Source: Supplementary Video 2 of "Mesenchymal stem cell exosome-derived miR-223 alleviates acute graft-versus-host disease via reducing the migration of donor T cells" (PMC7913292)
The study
The authors examine microRNA miR-223, carried in exosomes from mesenchymal stem cells, and test what it does to T cell behaviour on endothelium and in a mouse model of acute graft-versus-host disease.

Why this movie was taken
It is the negative-control condition of an in vitro crawling assay; a companion movie shows the miR-223 mimic condition. Mouse primary lymphatic endothelial cells were grown as a monolayer in a channel slide and transfected with the normal control for 24 h. Mouse CD4+ T cells differentiated into Th1 cells in vitro and stained with green CellTracker were added. After about 20 min, non-adherent cells were rinsed off, and after a further 10 min at 37 °C time-lapse imaging was done on an Operetta CLS. Green marks Th1 cells; the endothelial cells have no stated label. The coloured lines with arrowheads are not explained, but are presumably software cell tracks; their colours are not defined. Single panel. Frame interval, duration and scale are not given; many video frames are repeats.

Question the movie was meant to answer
How do Th1 cells move on a control-transfected lymphatic endothelial monolayer, in speed and distance?

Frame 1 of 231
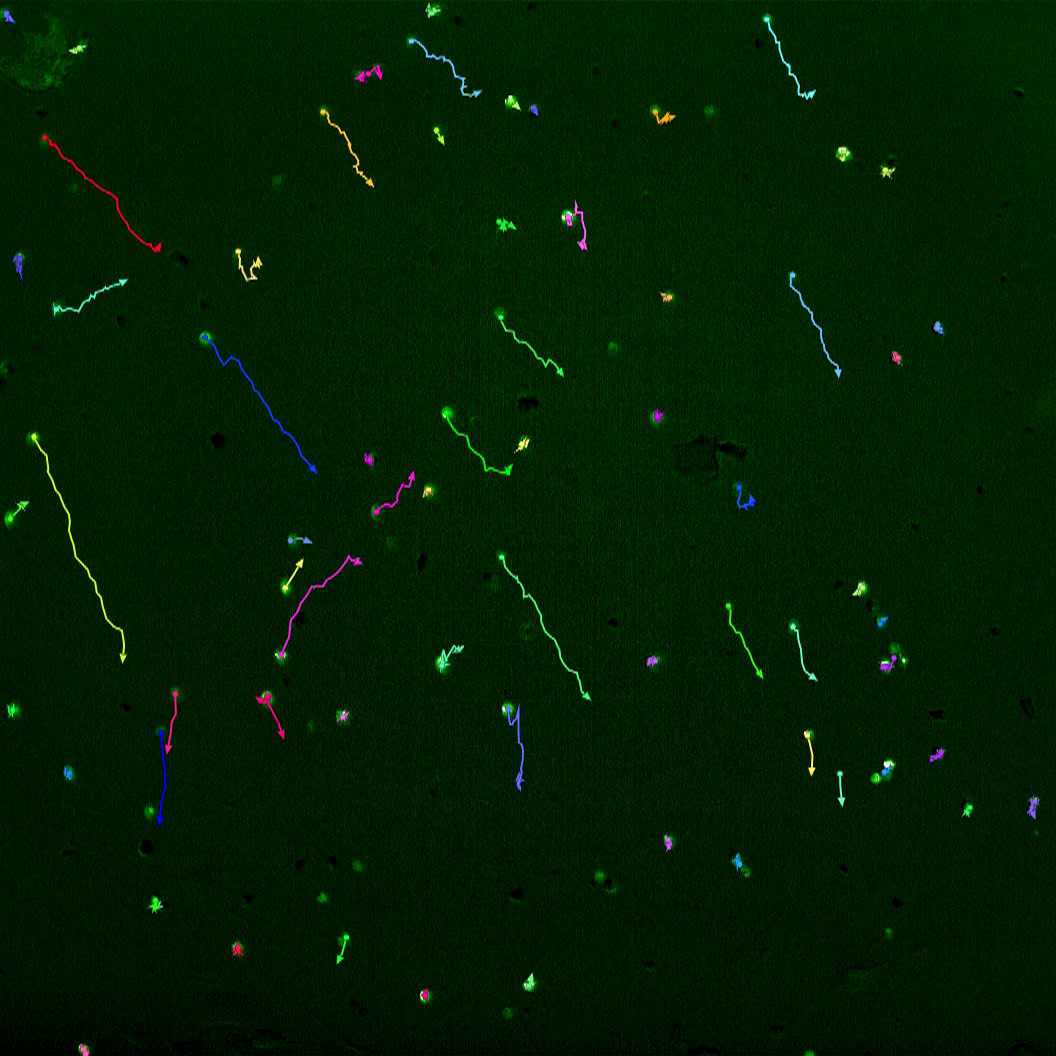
Th1 cells are resting or crawling on a sheet of lymphatic endothelium, as T cells do inside lymphatic vessels. In other work, T cells hold endothelial ICAM-1 and VCAM-1 through the integrins LFA-1 and VLA-4, while chemokine signals polarise them: actin pushes the front forward and myosin retracts the rear. Crawling requires grip that is constantly made and released, so the endothelium can set the pace through the ligands it displays. The companion movie tests whether miR-223 alters this interaction; here the endothelium received only control RNA, giving baseline speed and distance.

The CellTracker-labelled Th1 cells are sparse, mostly single and roundish at this magnification, having stayed attached through the rinse. The endothelium is unlabelled, so its junctions and integrity cannot be judged. No movement can be seen in one frame, but the presumed tracks are already drawn ahead, with many cells sitting at the end opposite the arrowhead. If they are forward paths, the population is mixed: some cells will travel many cell diameters, while others jiggle in place, perhaps firmly arrested or poorly polarised, though a short path may also be one that the tracking lost. Many long paths share a heading, which could reflect residual flow or a guidance cue; the short, confined tracks among them argue against simple drift of the whole field.

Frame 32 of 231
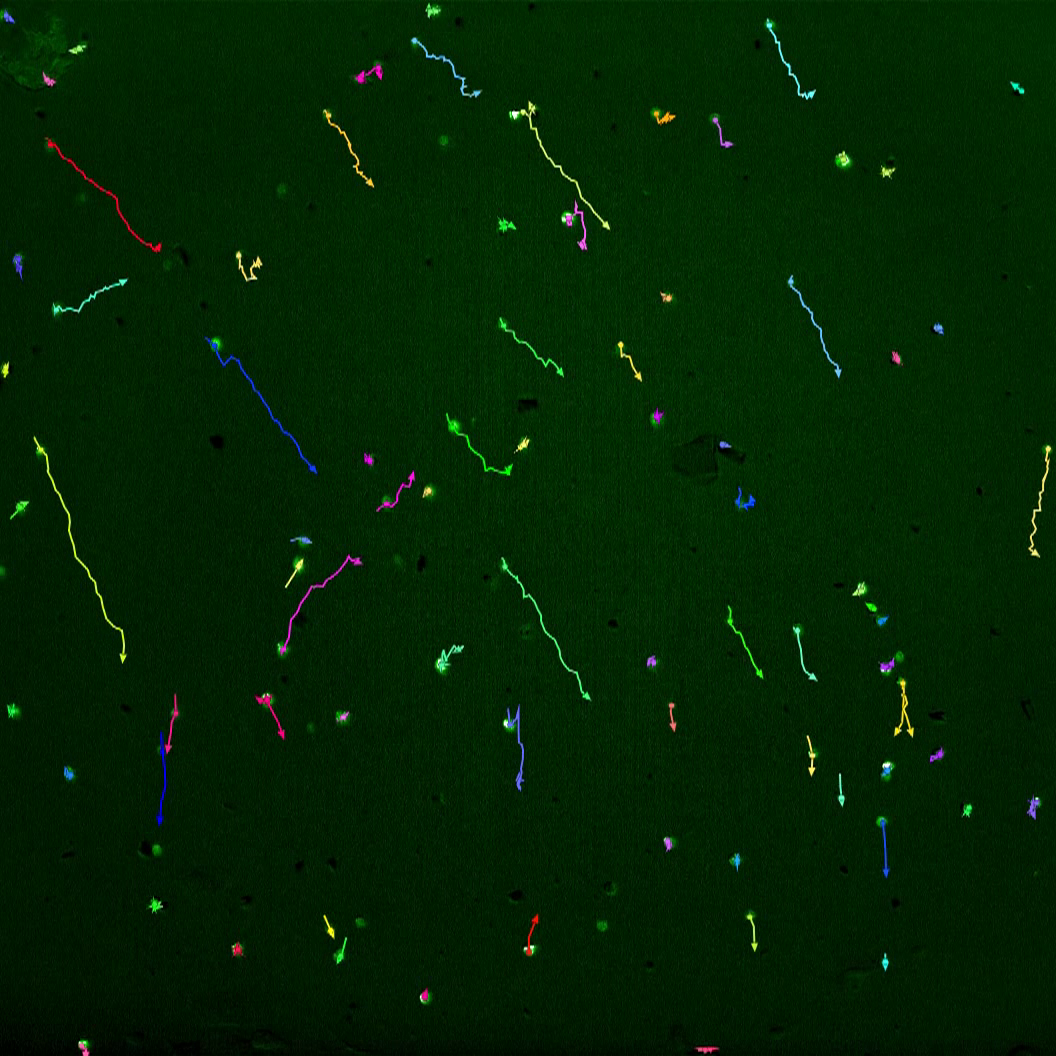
The Th1 cells show two kinds of behaviour: many edge along the endothelium, while others stay in place despite being exposed to the same fluid. Tracked movers have advanced by about a cell diameter toward their arrowheads, some pausing while neighbours step. Several faint, initially untracked cells shift in the common heading too, by up to several diameters near the field's lower end, and some leave neighbours that stay put. They may be loosely attached and nudged by residual flow, which would inflate speed and distance if counted as crawling.

Flow cannot explain everything. A few cells move against this heading, so they are probably crawling actively; one bright cell near the lower edge climbs about two and a half diameters. The confined cells are presumably held by firmer integrin bonds. No actin or integrin is imaged to confirm this.

Tracks appear and disappear between frames, so they are not all complete cell histories. The forked track at lower right runs beneath two neighbouring cells that are already separate, so it is no sign of division.

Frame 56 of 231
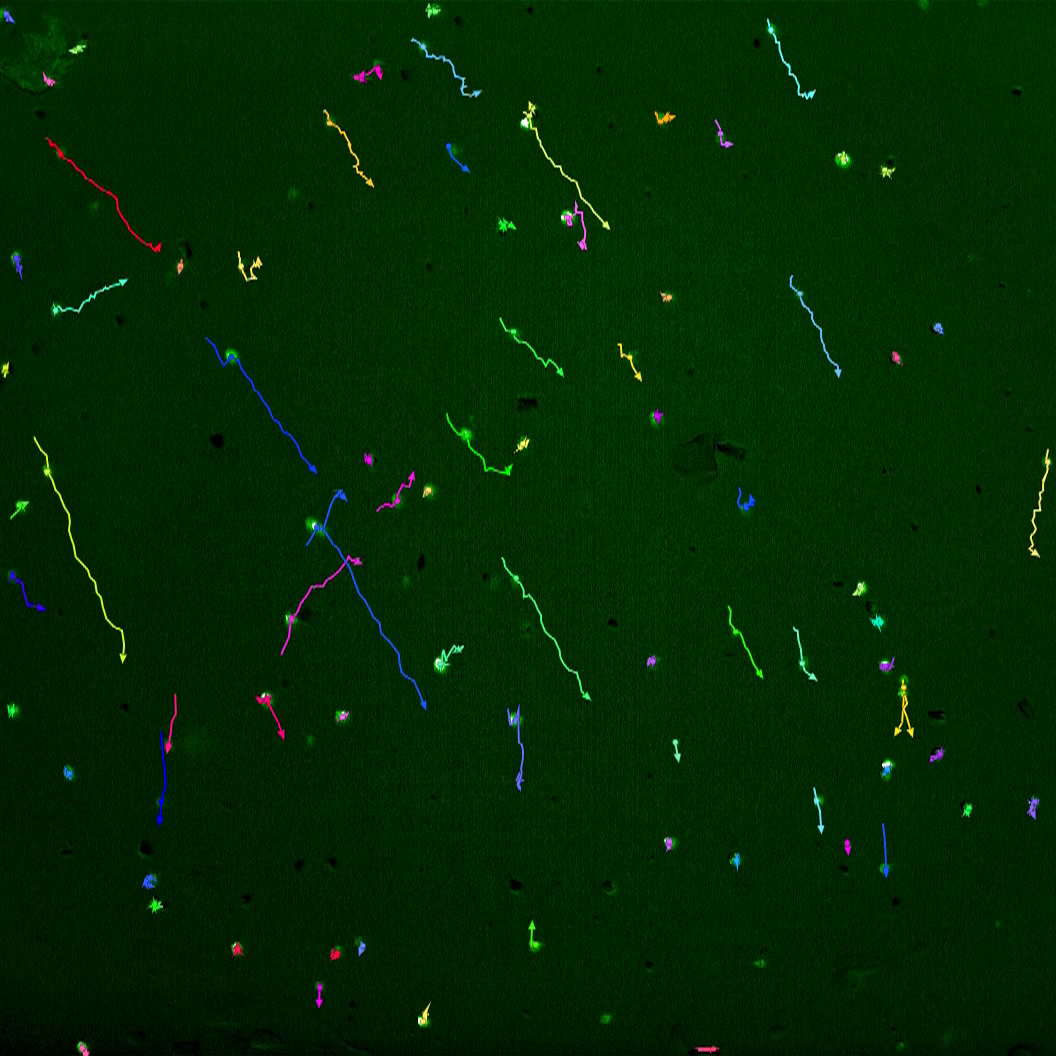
Th1 motility now separates by pace. Tracked crawlers edge one to two cell diameters in short steps over a substrate that keeps its position. Near the field's lower end, several cells slide about three to four diameters, and one about seven, along straighter paths in the common direction, suggesting residual flow or weaker grip. Two faint cells there move early, then stay put, as if adhesions had caught.

Other cells resist the common heading. One mover left of centre climbs against it, and a bright cell nearby advances until it touches a neighbour and then continues, the two remaining close. Self-generated traction is the likeliest driver, since flow in one direction would not carry cells both ways. The contact may be chance; both cells can be followed separately up to it, so the fork in their track records a meeting rather than a division.

Near the lower edge, a cell appears to move roughly two diameters against the heading, then fall most of the way back. It could be a crawler losing grip or swinging on a tether; only its start and end adhesions, unseen here, could tell.

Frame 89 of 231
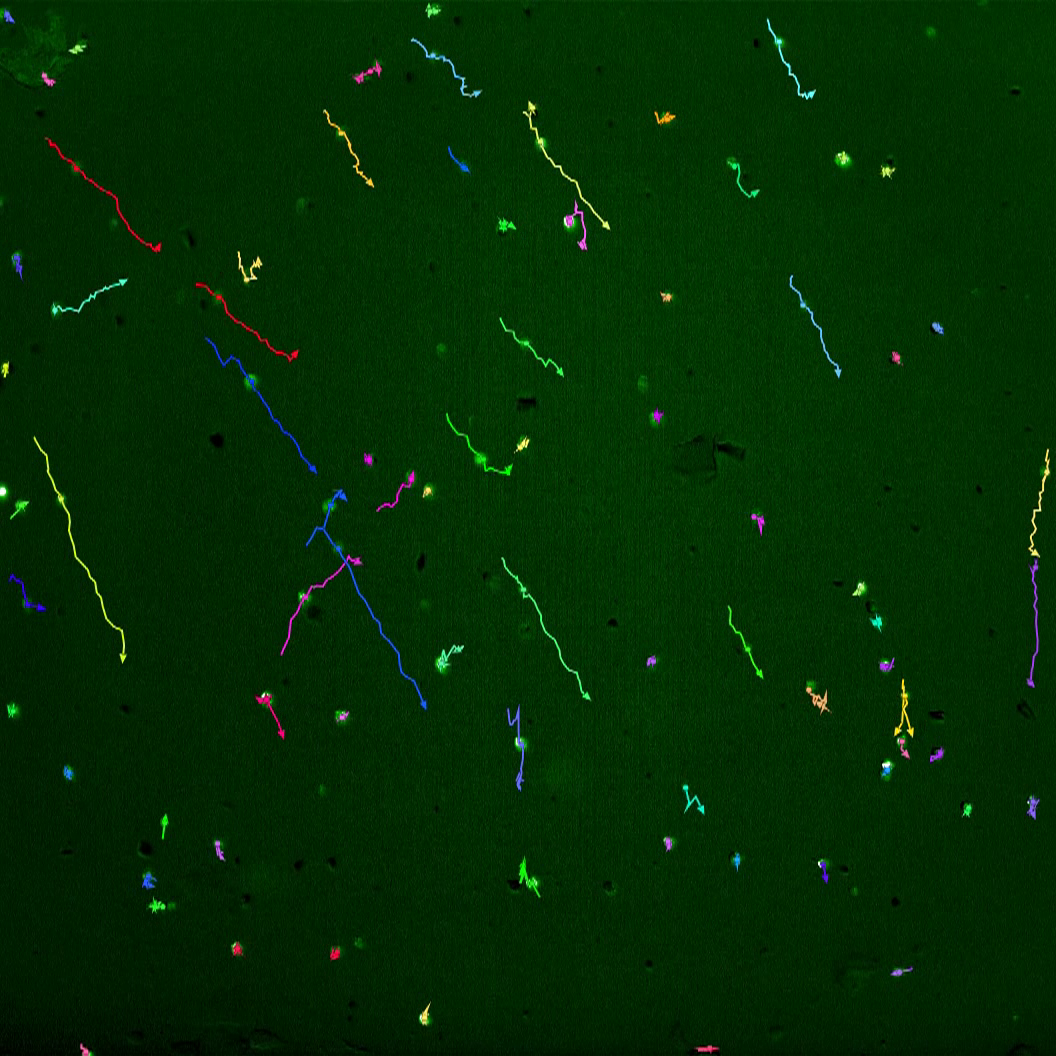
The Th1 cells look increasingly like active crawlers that stop, turn and restart. The pair that touched left of centre has parted, one cell heading along the common direction and the other against it. Residual flow alone would not drive neighbours apart like this; each probably has its own actin-driven front. The cell near the lower edge climbs about four to five diameters against the common heading, making self-powered crawling likelier than swinging on a tether. Another cell below centre first edges against that heading, then reverses.

A new arrival appears near the lower left: a defocused cell shifts about four diameters along the common heading in one step, then sharpens and moves on at only one to two diameters per step. It was probably suspended and is settling onto the monolayer, so the fluid itself seems to drift along that heading. A bright cell also enters at the left edge beside a stationary neighbour.

Several movers at lower right continue after one track ends and are picked up by another. Such splitting would understate distance per cell, and short tracks need not mean arrest.

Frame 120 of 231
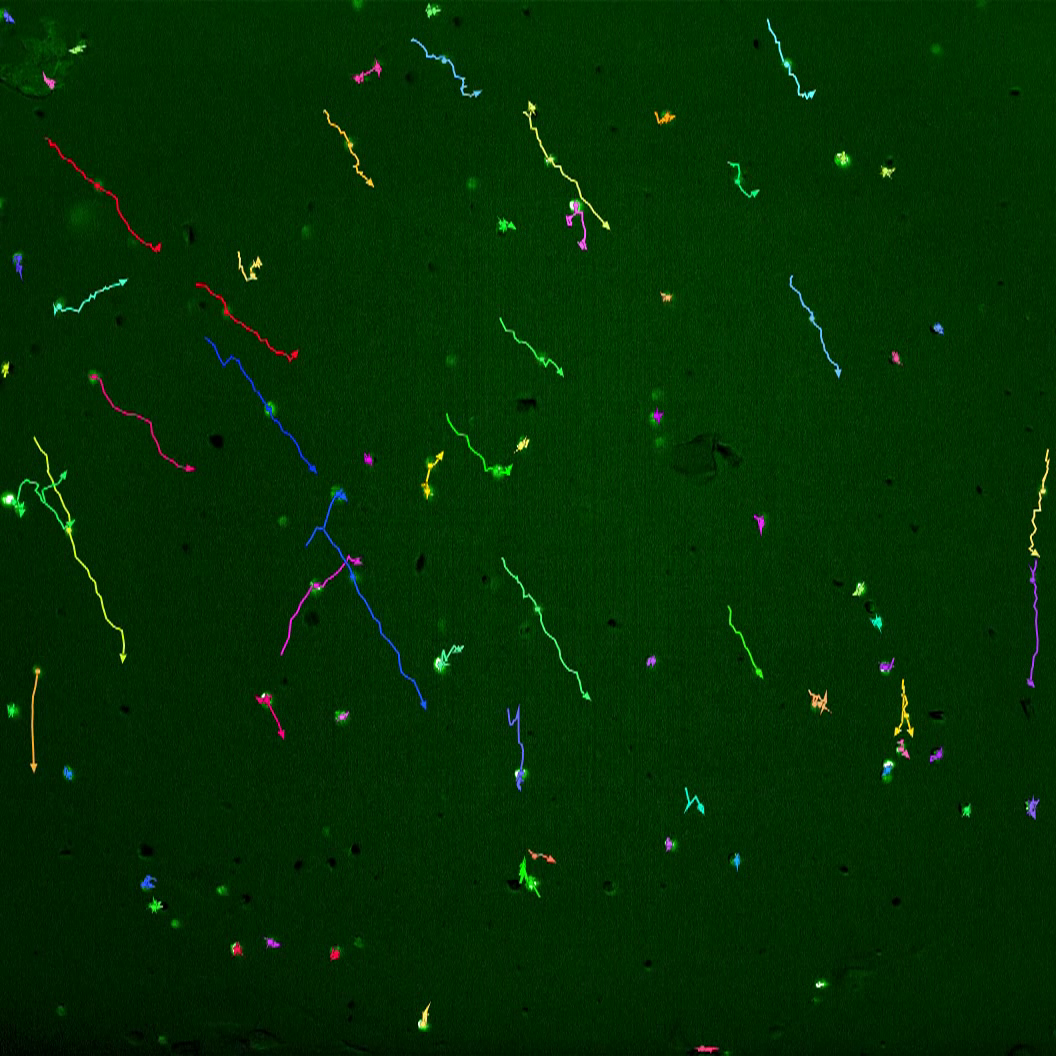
The Th1 cells are exchanging between drifting, holding and crawling. In the upper left, a defocused cell sharpens and slows from about two diameters per step to about half a diameter as a track picks it up, probably captured by new integrin bonds. Near the lower left the reverse seems to happen: the cell that settled in the last interval holds within about a diameter from frames 96 to 113, then by frame 120 lies nearly three diameters along the common heading, and a neighbouring crawler jumps too. Their bonds probably gave way, perhaps in a pulse of flow, although identity across the jump is inferred.

At the left edge, a tracked crawler loses its track, turns and slides about five diameters, fastest at first, so one cell can pass from crawling to sliding.

Many tracked crawlers advance another two to three cell diameters in short steps. The cell left of centre that crosses the general heading keeps climbing about one diameter, and a bright cell above centre also edges upward, so both are probably self-propelled. A fainter cell, which has been climbing across the heading too, lingers beside an arrested one, then steps away. Their shared forked track therefore probably records an encounter, not a division.

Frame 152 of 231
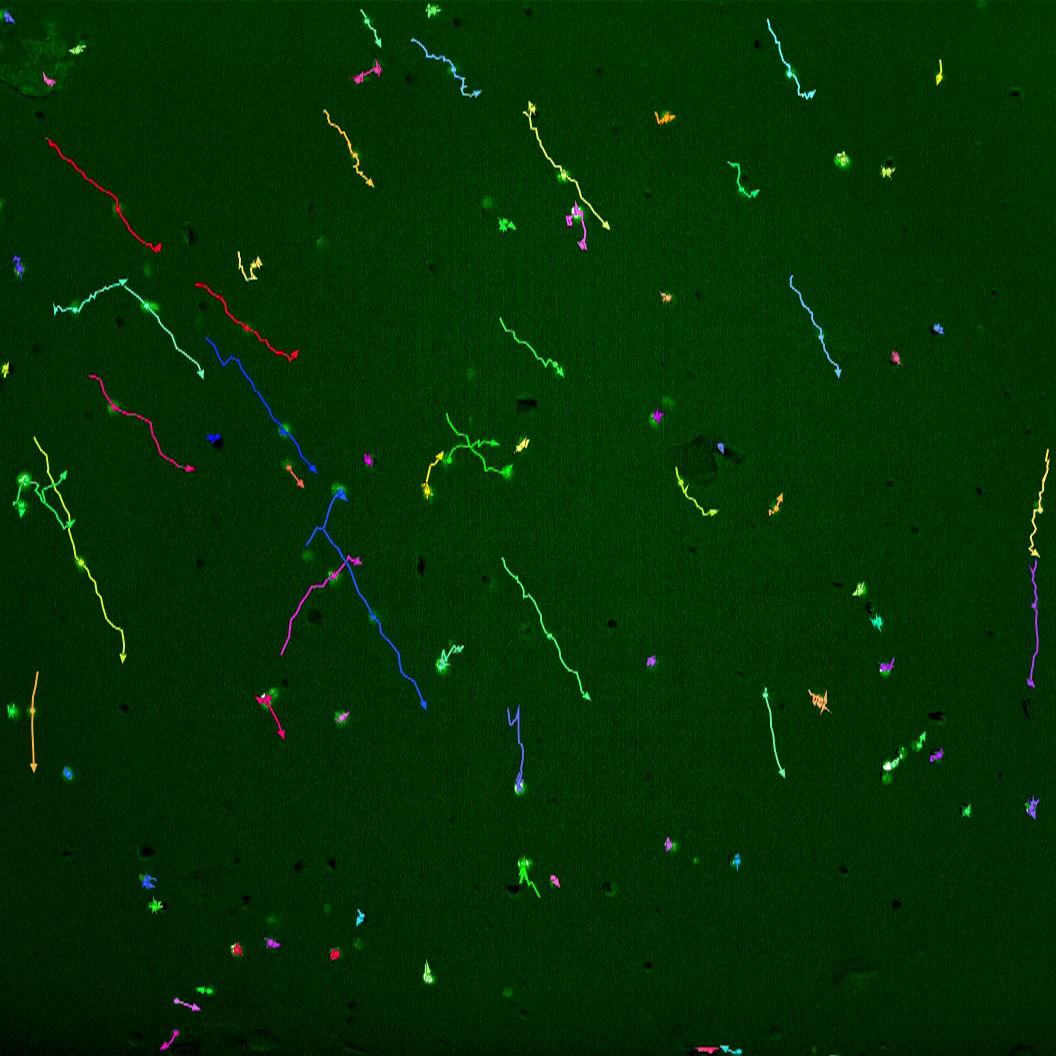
Another Th1 cell appears to be captured by the endothelium during this interval. In the upper left, a faint, broad, defocused cell travels about four diameters in one step along the common heading, then sharpens and slows to about one diameter per step as it is picked up by a track. It was probably drifting above the monolayer until integrins gripped endothelial ligands; neither is imaged. Some fast, faint cells are therefore probably suspended rather than loosely bound, and should not count as crawling.

Beside it, an attached cell that had stayed put edges across the heading, probably self-propelled, while other tracked crawlers advance two to three diameters. At the left edge, the bright cell that had come in from outside the field and pressed against a stationary neighbour climbs off it, leaving them about two diameters apart. Their separate arrivals make this a parting of two cells, not a division. Near the lower edge, a cell that had nearly stalled apparently jumps between three and four diameters against the heading, if its identity is preserved.

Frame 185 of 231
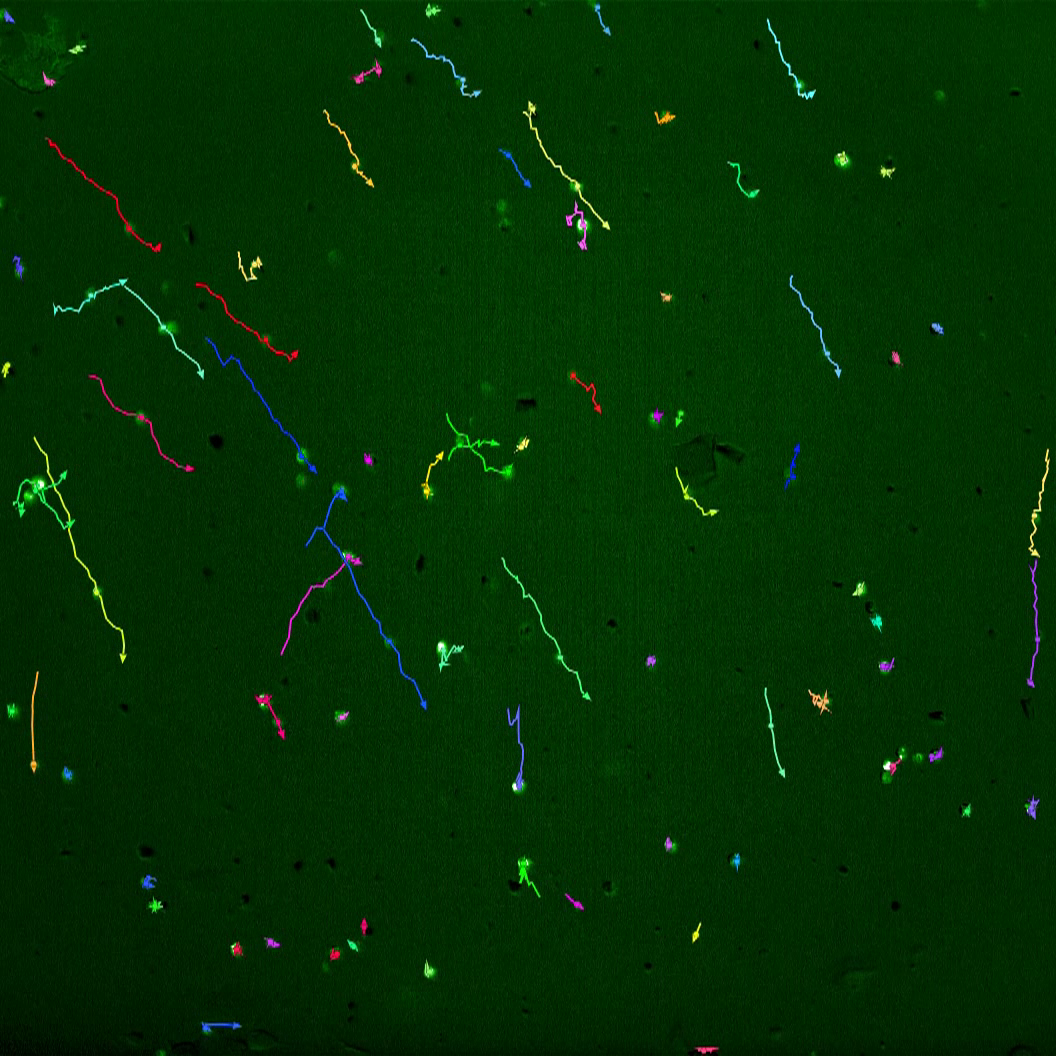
The Th1 cells are moving past and around one another while the endothelium sets no single pace. Most crawlers gain two to three diameters, but the cell that began sliding at the left edge continues about four along a nearly straight line, probably with weaker grip or residual flow.

Near the centre-left, one cell climbs against the common heading and then slows, while a faint cell passes close by in the opposite direction, about three diameters along that heading. Below them, a cell slips round an arrested neighbour and leaves it behind, so a firm hold is probably a property of the individual cell rather than the patch of endothelium. A bright cell above centre that had edged upward now moves about one diameter downward.

At the left edge, the recently parted pair closes up again: the brighter cell shifts sideways and its partner, until now almost stationary, climbs about a diameter to meet it. The restart shows that this cell was not permanently arrested.

Not every short track is an arrested T cell: one sits on a dark spot without evident CellTracker.

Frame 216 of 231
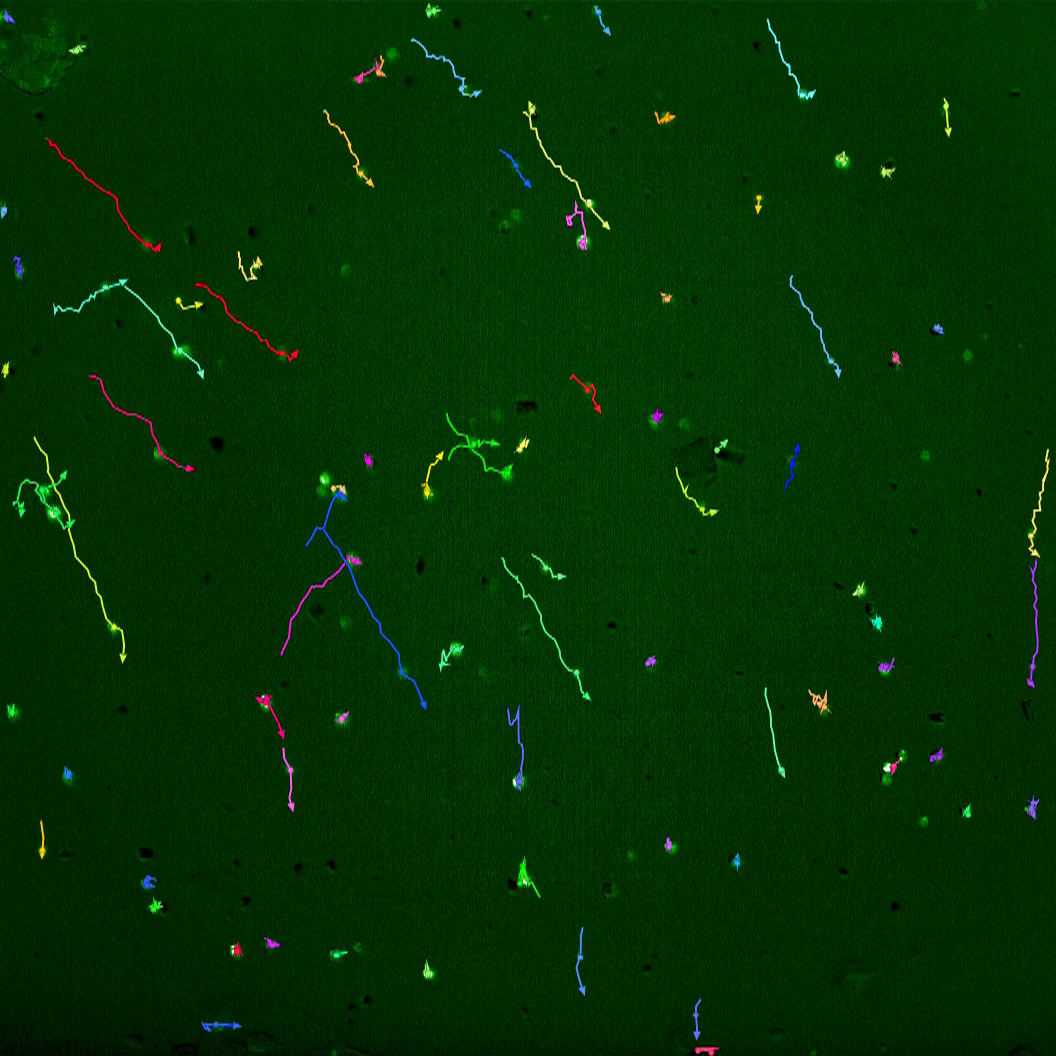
The Th1 cells are meeting and parting again, with contact apparently neither trapping them nor setting a shared course. Left of centre, a steady crawler gains about two diameters and catches a fainter cell drifting the same way; both close on a stationary cell. The crawler keeps moving after its track ends, so lost tracking is not arrest. This may be crowding along a common route; adhesion between T cells is untested.

At the left edge, the tight pair separates again: the brighter cell follows the common heading while its partner moves across it. Because the two arrived separately, this is repeated contact between independent crawlers, not division.

Elsewhere most crawlers gain two to three diameters. Near the lower left, the long-sliding cell speeds up to about two diameters per step until frame 200, then falls back to about one, its earlier pace and still faster than most crawlers; grip or flow may fluctuate. Only the slow phase carries the new track, which would understate its speed. A long-confined cell near the centre shifts about one diameter sideways.

